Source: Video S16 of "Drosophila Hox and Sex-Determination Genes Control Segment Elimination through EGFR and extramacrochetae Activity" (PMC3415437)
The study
The authors film the abdomen of living Drosophila pupae to learn why adult males lack the seventh abdominal segment (A7), which females have. Adult abdominal epidermis is made by small diploid cells, the histoblasts, which replace large polytenic larval epidermal cells during pupal life. The authors alter Hox, sex-determination, signalling and other genes and follow the cells.

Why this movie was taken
It is an overexpression test of extramacrochetae (emc), which encodes an HLH protein. The male pupa is UAS-emc/UAS-GFP; pnr-Gal4/+. The pnr-Gal4 driver raises emc in the central dorsal region of the whole abdomen, and GFP (green, the only colour) marks where the driver is active. Single panel; by the paper's convention posterior is at the top, so A5 and A6 lie below A7. Confocal maximum projections, stated as one every 10 min, about 36 to 50 h after puparium formation. No clock or scale bar is visible.

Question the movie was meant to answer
How do the epidermal cells of the different abdominal segments behave over this period when emc is raised in the central dorsal region?

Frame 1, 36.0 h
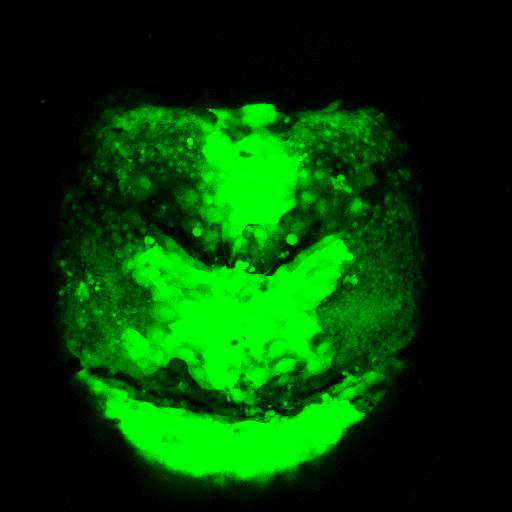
The dorsal abdominal epidermis is being rebuilt: small diploid histoblasts multiply and spread while the large polytenic larval cells are extruded and cleared by macrophages. Hox input, mainly Abdominal-B, together with the sex-determination genes, sets each segment's fate. In normal males, A7 forms an epidermis and then loses it, whereas A5 and A6 persist. Emc is an HLH protein that lacks a basic DNA-binding region and blocks bHLH partners. Raising it across the dorsal pnr domain tests whether extra Emc alters cell behaviour, perhaps driving A7-like loss in segments that should survive.

At 36 h larval cells still hold the centre of every segment in view. The strongest GFP fills a narrow posterior patch, probably A7, a broad winged territory, probably A6, and an anterior crescent, probably A5; their margins are scalloped by large, plump cells, so they are probably mostly larval. Fine-grained, dimly labelled flanks are probably histoblasts. Beside the A7 patch lie large, round, weakly labelled profiles, probably larval cells with little driver activity, with a fine-grained histoblast band along A7's posterior edge. The darker strips that mark the segment borders also contain dim, large cells, and both borders bow anteriorly at the flanks. Small round bodies in the A6/A7 strip could be extruded cells or macrophages carrying GFP debris. Saturation hides individual cells, so larval retreat must not be mistaken for loss of adult epidermis.

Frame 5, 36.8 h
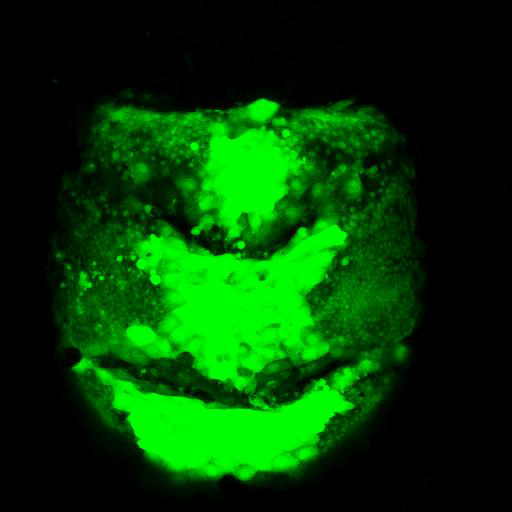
Larval epidermis is giving way to histoblasts in all three segments. The strongly GFP-expressing larval territories shrink from their sides: the anterior crescent (probably A5) pulls in at both flanks and A6 narrows at its waist. Fine-grained, dimly labelled tissue, with the texture of small histoblasts, borders these retreating margins, so shrinkage here need not mean that adult epidermis is being lost.

The midline tissue is also sliding posteriorly. Both borders of A6 move back together, so A6 keeps its length, while the probable A7 territory, whose posterior edge hardly moves, loses about a tenth of its midline length. A7 may be contracting, or the abdomen may be shifting so that A7 tilts out of view.

In normal pupae, histoblasts advance as larval cells migrate dorsally, constrict apically and are extruded (PMC3314956), and macrophages engulf them. Bright round bodies now stand apart at one lateral tip of A6, consistent with extruded cells or GFP-loaded macrophages, though migration or contraction of surviving larval cells could also narrow the territories. So far nothing separates an Emc effect from ordinary replacement.

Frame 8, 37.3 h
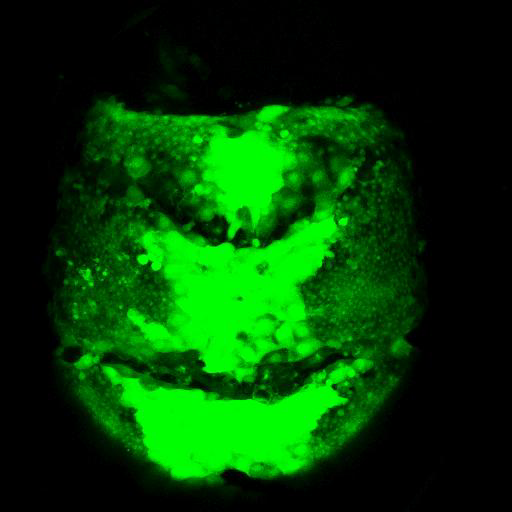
Larval cells keep leaving at the edges of their territories, now partly cell by cell. At A6's anterior lateral corner, a large, plump GFP-bright cell loses most of its area within about half an hour, leaving a thin, irregular remnant. That suits apical constriction and extrusion better than sideways displacement, though the sinking itself is not visible in projection. The opposite wing tip of A6 frays as a round body separates from it, probably an extruded fragment or a macrophage carrying GFP debris.

A6's waist and A5's flanks draw in slightly further, with fine-grained histoblast tissue occupying the vacated edges. Near A6's anterior border, individual rounded cells stand out with darker gaps between them, so larval cells may be loosening or shrinking there too.

The A7 patch keeps roughly its width, but its midline length falls by about another 15%, as A6 slides posteriorly at nearly constant length. The A5/A6 border, bowed at 36 h, is straightening because its midline part moves back faster than its flanks. In other abdominal segments, larval cells migrate posteriorly most strongly near the midline, which was proposed to straighten such borders (PMC3314956). A7 is therefore already foreshortening or contracting, with no visible Emc effect yet.

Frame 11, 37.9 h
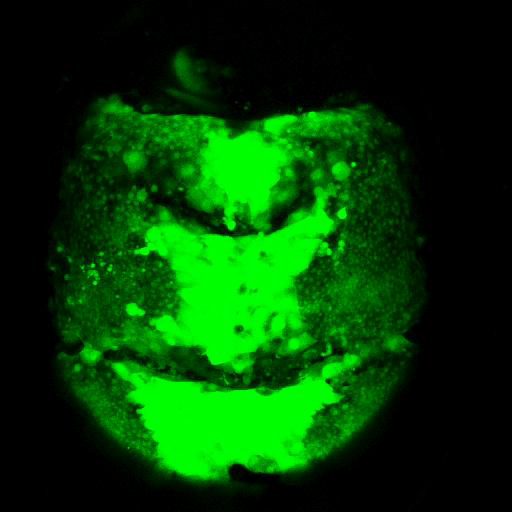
The larval epidermis is coming apart at its corners while histoblasts press into its flanks. At A6's anterior lateral corner, the remnant of the shrinking plump cell, still joined by a thin strand to its neighbour at 37.3 h, rounds up and is nearly pinched off by 37.7 h; it is now an isolated bright body with histoblast-textured tissue around it. One larval cell has thus probably gone from full size to a detached, condensed body in a little over an hour, as expected of constriction and extrusion. Small round bodies also gather beside A6's posterior wing, probably extruded fragments or macrophages carrying larval GFP.

A6's waist loses roughly a tenth of its width, with histoblast tissue flush against both sides, whereas A5's flanks barely move. Fewer separate rounded cells remain near A6's anterior border, consistent with some having left.

A7's ragged anterior end keeps shortening and the border with A6 again shifts posteriorly, taking nearly another tenth off A7's midline length. Because A6 and its border with A5 move back together, this could be A7 contraction pulling on A6 or simply abdominal movement, so no Emc-specific loss is evident yet.

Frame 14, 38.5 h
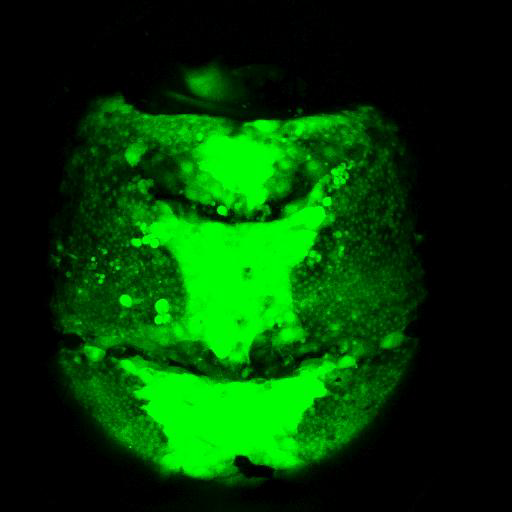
Larval cells at the territory edges are now visibly dying, leaving histoblasts in their place. At the anterior lateral corner of A6, the GFP-bright cell beside the already isolated body curls away from the sheet, detaches by 38.3 h and resolves into one large and two smaller spheres. Beside A7, a rounded cell becomes angular and brighter, then breaks into a cluster of small vesicles. Both sequences suit apoptotic fragmentation, which normally accompanies larval cell extrusion, though the vesicles could already be inside a macrophage. At least some of the round bodies noted earlier are therefore probably direct remains of larval cells.

A6's waist narrows by about another tenth, its anterior border recedes beside the midline, and A5's flanks draw in too. The tissue between the A6 groove and A7's posterior edge shortens again, while the ragged tip of A7 breaks into round bodies. Early A7 shortening is now more plausible, but abdominal movement still competes, and an Emc effect remains unresolved.

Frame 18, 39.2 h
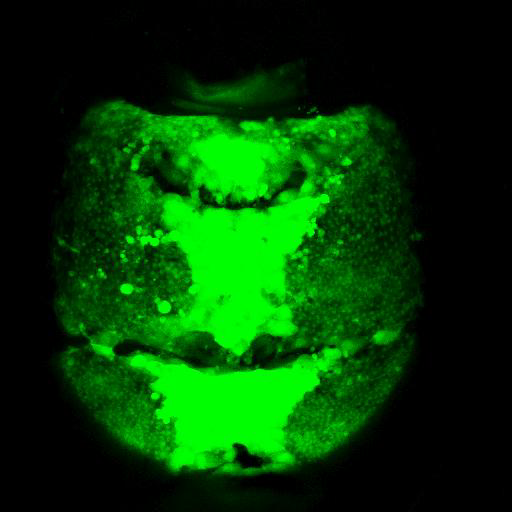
Larval cells leave along all three territories, and their removal is now clearest in A5. The strongly GFP-expressing part of A5 loses roughly a fifth of its width halfway along the segment, fine-grained histoblast tissue fills the vacated flanks, and round bodies bead off both its sides. A6's waist narrows by about 15%, and its plump posterior wing tapers to a thin arm ending in a bead. Beside A7, another isolated GFP-bright cell contracts, then breaks into a string of vesicles, repeating the apoptotic sequence seen opposite. The three-sphere remnant near A6's anterior corner ends as one sphere, probably because its smaller fragments were cleared or engulfed by a macrophage.

The tissue between the A6 border and A7's posterior edge shortens again, by over a tenth, while A5 and A6 keep about the same length and slide posteriorly together. That fits A7 contraction drawing the anterior segments back, but equally a shift of the whole abdomen that folds or tilts A7 out of view, so the cause stays open. A crescent of GFP-positive tissue behind A7 is probably the genitalia, which rotate at this stage in other males. The histoblast sheets of A5 and A6 stay intact, so extra Emc shows no A7-like loss there yet.

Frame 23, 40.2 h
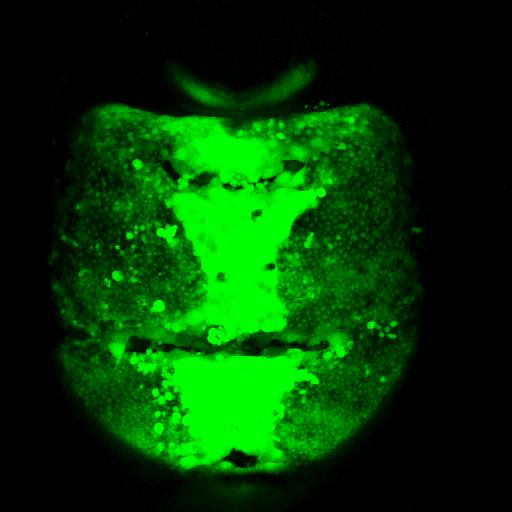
Larval cells go on leaving A5 and A6, faster than before: A6's waist loses about a quarter of its width and A5 about a fifth, with histoblast tissue filling behind. A bright, elongated cell in the lateral A5/A6 border strip becomes angular, then breaks into beads within about half an hour. A lobe at A6's anterior end rounds up into a ring of vesicles. Beside A7, the earlier string of vesicles condenses into one sphere, probably because a macrophage collected them.

The dim, large cells that filled the A5/A6 strip shrink away, leaving mainly a dark slit, so weakly labelled larval cells are probably being lost there too. The border itself, bowed at 36 h, is now almost straight. Small dark gaps inside A6's larval sheet, present earlier as shifting specks, become more conspicuous; they could mark cells leaving from the interior or unlabelled macrophages.

A7 shortens again, by roughly a fifth, while its ragged anterior end sheds round bodies. A6 and A5's posterior border shift posteriorly but the anterior limit of A5's bright territory now stays put, favouring A7 contraction over whole-abdomen movement, though that limit lies on the curved edge of the view and folding remains possible. The A5 and A6 histoblast sheets stay continuous, so Emc still causes no visible loss there.

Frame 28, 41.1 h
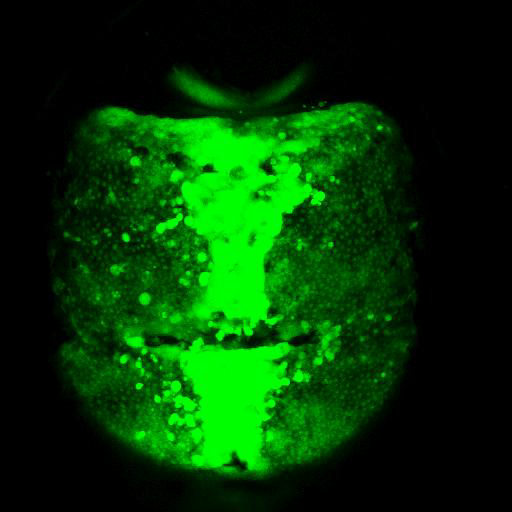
Larval cells keep being removed toward the dorsal midline in A5 and A6, at a pace that is undiminished. A6's waist again narrows by about a quarter and mid-A5 by about a third, with continuous, finely dotted histoblast epithelium following both. Clusters of round bodies beside A5 suggest that clearance lags behind cell removal. The vesiculated lobe at A6's anterior end disperses into a fringe of beads as that border recedes, so A6's larval sheet is now eroding from its anterior end as well as its flanks.

The dark gaps in A6's waist close by about 40.7 h, so they were transient, perhaps extrusion sites sealed by neighbours or passing unlabelled macrophages. Posterior A6 then becomes mottled, probably as its larval cells loosen.

A7 shortens by about another fifth, and cells progressively bridge its border strip with A6 until only isolated gaps remain. A7 contraction could be drawing A6 against it, though folding remains possible. Extra Emc still causes no visible loss of A5 or A6 histoblasts.

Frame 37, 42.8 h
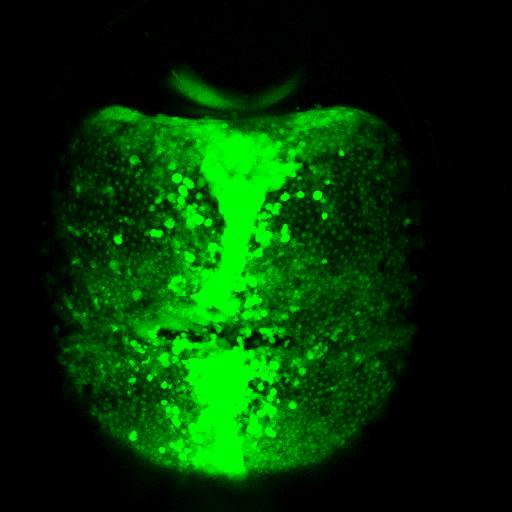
Larval cells are now being cleared in bulk from A5 and A6, leaving only a narrow dorsal bridge between the two advancing histoblast sheets. Posterior A6 erodes first, its plump shoulders breaking into round bodies by about 42.1 h. The waist narrows little until about 41.7 h, then loses nearly half its width, so the front advances in bursts, region by region. One flank of mid-A5 lasts until about 42.2 h, then breaks into beads separated by small gaps. In other work, larval cells switch late in replacement from dying singly to dying in clusters (PMC11472926), which these bursts resemble.

Round bodies now lie scattered over the histoblast tissue, well behind the retreating larval margin, so cell death is outpacing clearance. Some may be macrophages loaded with GFP-labelled debris.

The last gaps between A7 and A6 close by about 42.6 h, leaving one tapering larval territory, and A6's posterior slide stops at about the same time. A7 is no longer separable here; contraction or folding would both explain this. The A5 and A6 histoblast sheets remain continuous, so extra Emc still causes no evident loss of adult epidermis there.

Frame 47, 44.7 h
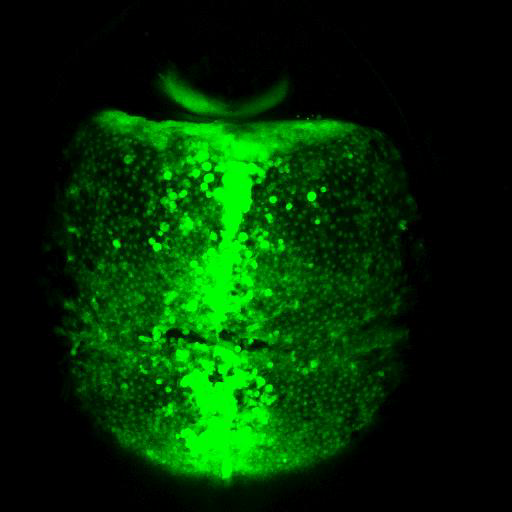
The histoblast sheets of the two sides are converging on the dorsal midline in A6, with only a thin seam of larval material between them. The funnel at its posterior end, which includes whatever larval tissue remains from A7, shrinks to about half its width, mostly after 43.2 h, and the waist thins to a tapering thread. Anterior A6 stays solid until about 44.1 h, then breaks into beads and small gaps, as expected if its last larval cells die almost together.

A5 behaves differently: its strip narrows little but becomes ragged and perforated, so its larval cells are breaking up in place and debris probably lingers. Round bodies still litter both segments, so clearance by macrophages remains slow.

The dark gaps in the A5/A6 border shrink and tissue bridges them near the midline, probably as the two segments' epithelia meet. A thin GFP-positive band persists along the posterior edge. In a male with a posterior-compartment marker from the same study (Video S3), A7 is nearly gone at about this age and A6's posterior compartment forms such a band against the genitalia, so the band here may be residual A7, posterior A6 or both; the pnr marker cannot tell. A5 and A6 histoblasts remain continuous, with no visible Emc-driven loss.

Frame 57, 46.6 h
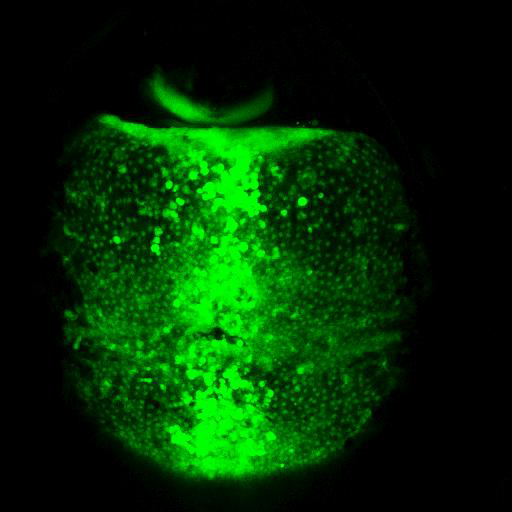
The last larval cells along the dorsal midline are disintegrating, and the two A6 histoblast sheets are probably closing beneath their remains. Posterior A6's solid column first widens as lobes bulge out, then breaks into packed spheres by 46.6 h, so its cells fall apart where they are. The thread at its waist thins until about 46.0 h, then splits into beads with histoblast-textured tissue between them. A5's strip breaks up similarly. Many stray round bodies barely move, so clearance still lags behind death.

Beside the midline in anterior A6, fine-grained tissue becomes brighter on one side only, possibly medial histoblasts with pnr-driven GFP, although debris, glare and tissue curvature could add signal. The A5/A6 gaps close from the sides, leaving one small midline opening.

The posterior band becomes smoother and its lateral ends draw in, forming a wedge continuous with A6. A transient gap between them closes by about 46.0 h. Contraction or inward tilting of the last A7 tissue would fit, but so would A6's posterior compartment taking up the rim, as in control males. A5 and A6 epithelia persist, with no visible Emc-driven loss.

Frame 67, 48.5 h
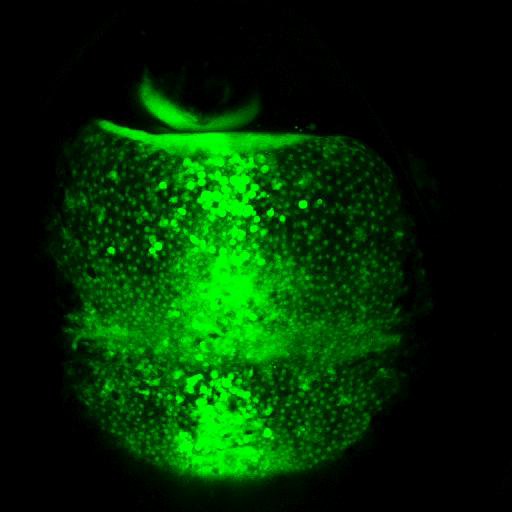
The A6 epithelium is now probably continuous across the dorsal midline, and what remains there is increasingly debris rather than larval sheet. The packed spheres in posterior A6 loosen without travelling far, and histoblast-textured tissue shows between them, as expected if dead larval fragments linger beneath a closed epithelium while macrophages clear them slowly. The beaded thread at A6's waist gives way to a diffuse, fine-grained zone that grades into the flanks. Its glow spreads on one side of the midline but not the other, so pnr-driven GFP in medial histoblasts is possible, while underlying debris or curvature may explain the asymmetry.

The A5/A6 midline opening shrinks to a trace by about 47.9 h, and similar tissue spans the border by 48.5 h. A5's larval remains break into spheres at their posterior end, while the anterior part stays denser.

The posterior wedge, which may be the last of A7, A6's posterior compartment or both, flattens into a thinner lens and largely separates from A6's debris after 47.5 h. Continued contraction or inward tilting would both fit. A5 and A6 persist despite extra Emc.

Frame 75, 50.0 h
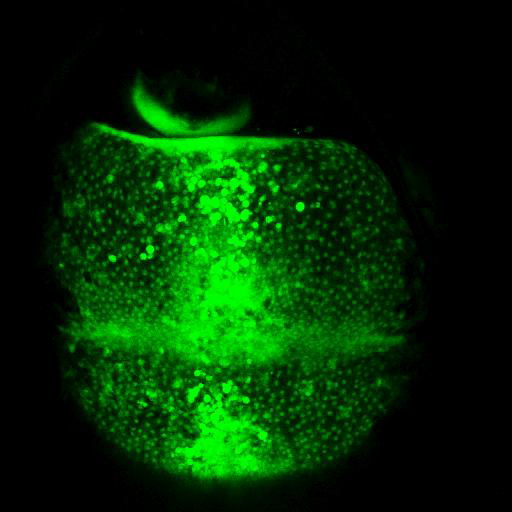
The adult epithelium of A5 and A6 now probably forms one sheet across the midline, while dead larval material lingers beneath or against it. Posterior A6's spheres thin out slightly, and fine-grained tissue shows more clearly at its waist. Isolated spheres keep nearly the same places among the histoblasts, which favours stationary corpses or sluggish debris-filled macrophages. A5's remains lose some spheres posteriorly but stay dense anteriorly, and its border with A6 becomes a more distinct, continuous band, probably closely packed cells or a shallow fold.

The posterior wedge thins further and draws in at one end. In control males of this study, A6's posterior compartment lies against the genitalia by this age, so the wedge is probably partly or wholly posterior A6, with little A7 left. By 49.8 h, curved lines appear among the debris just in front of it, perhaps creases as the rim contracts or tucks inward; extrusion of individual A7 cells is not resolved.

Over this period, extra Emc does not visibly make A5 or A6 disappear as A7 does in males. It therefore seems insufficient for segment loss here by 50 h, although subtler effects or altered timing cannot be excluded.

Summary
Two epithelial programmes overlap here: histoblasts replace polytenic larval epidermis in every segment, and A7 is reduced. At 36 h, strongly pnr-driven GFP marks mainly larval cells in probable A7, A6 and A5, flanked by dim histoblasts; large, weakly labelled cells also lie beside A7 and in the border strips. From 36 to about 42 h, midline tissue slides posteriorly and the bowed A5/A6 border straightens (by 40.2 h). From 37 to 40 h, larval cells at the margins shrink, detach and break into vesicles, consistent with extrusion and apoptosis, while continuous histoblast sheets follow toward the midline. From 40 to 43 h removal proceeds in bursts and A6 becomes hourglass-shaped. By 44.7 h only a ragged midline seam remains; it disintegrates by about 46.6 h, and the two sides probably fuse by 48.5 h. Dead larval fragments linger until 50 h, presumably awaiting or inside macrophages.

Meanwhile A7 shortens from the start, to roughly half its midline length by 40.2 h, and its larval patch merges with A6's by about 42.6 h. A narrow posterior band remains at 44.7 h and a thin rim at 50 h; in control males A6's posterior compartment forms this rim, so little A7 may be left. Contraction, cell loss or inward folding could all contribute.

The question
Partly answered. With extra Emc, A5 and A6 histoblasts still spread, replace larval cells and persist as an apparently continuous sheet (40.2, 44.7 and 50.0 h). At 50.0 h neither segment is pinched at the midline compared with its flanks, and A6 has lengthened. In Abd-B Fab7 males (Video S6), where A6 is lost, it instead shrinks to a strip at the genitalia. Probable A7 still shrinks (36.0, 40.2 and 50.0 h), as expected in males. So raised Emc appears insufficient to eliminate A5 or A6 by 50 h. The limits are real: until late, strong driver activity is seen mainly in larval cells, so how much Emc the histoblasts received, and when, is unclear; saturation and debris hide medial histoblasts. The midline larval seam lasts until about 46 h, against about 41 to 42 h in one nrg-GFP male (Video S5). This could be slower replacement or only a difference in staging, so altered timing, scattered extrusion or an effect on A7's loss cannot be excluded.

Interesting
1. Larval corpses persist. Several isolated spheres in A6 keep nearly the same relative positions from 44.7 to 50.0 h. Similar round bodies last for hours in control males (Videos S3 and S12), so this is probably normal rather than an Emc effect; whether they are free corpses or sluggish macrophages is unknown. Label macrophages and caspase activity separately, with and without UAS-emc.

2. A6 lengthens as A7 shortens. Both A6 borders move posteriorly until about 42 h, the posterior one slightly faster, and A6's border-to-border midline length rises by roughly a third between 36 and 50 h. A7 contraction may pull A6, A6 may expand into the space, or posterior migration of larval cells, known in other segments (PMC3314956), may carry it. The change is moderately certain, though tilting contributes. Cut the A7/A6 border by laser and measure recoil, or block extrusion in A7.

3. Histoblast spacing becomes uneven. By 50.0 h the dots, probably nuclei, are about 1.4 times farther apart in posterior A6 than near the A5/A6 border; at 44.7 h the spacing was similar. This could reflect regional differences in cell growth, division or tension; curvature could contribute, so confidence is moderate to low. Segment cells with a membrane marker and track divisions beside an engrailed reporter.

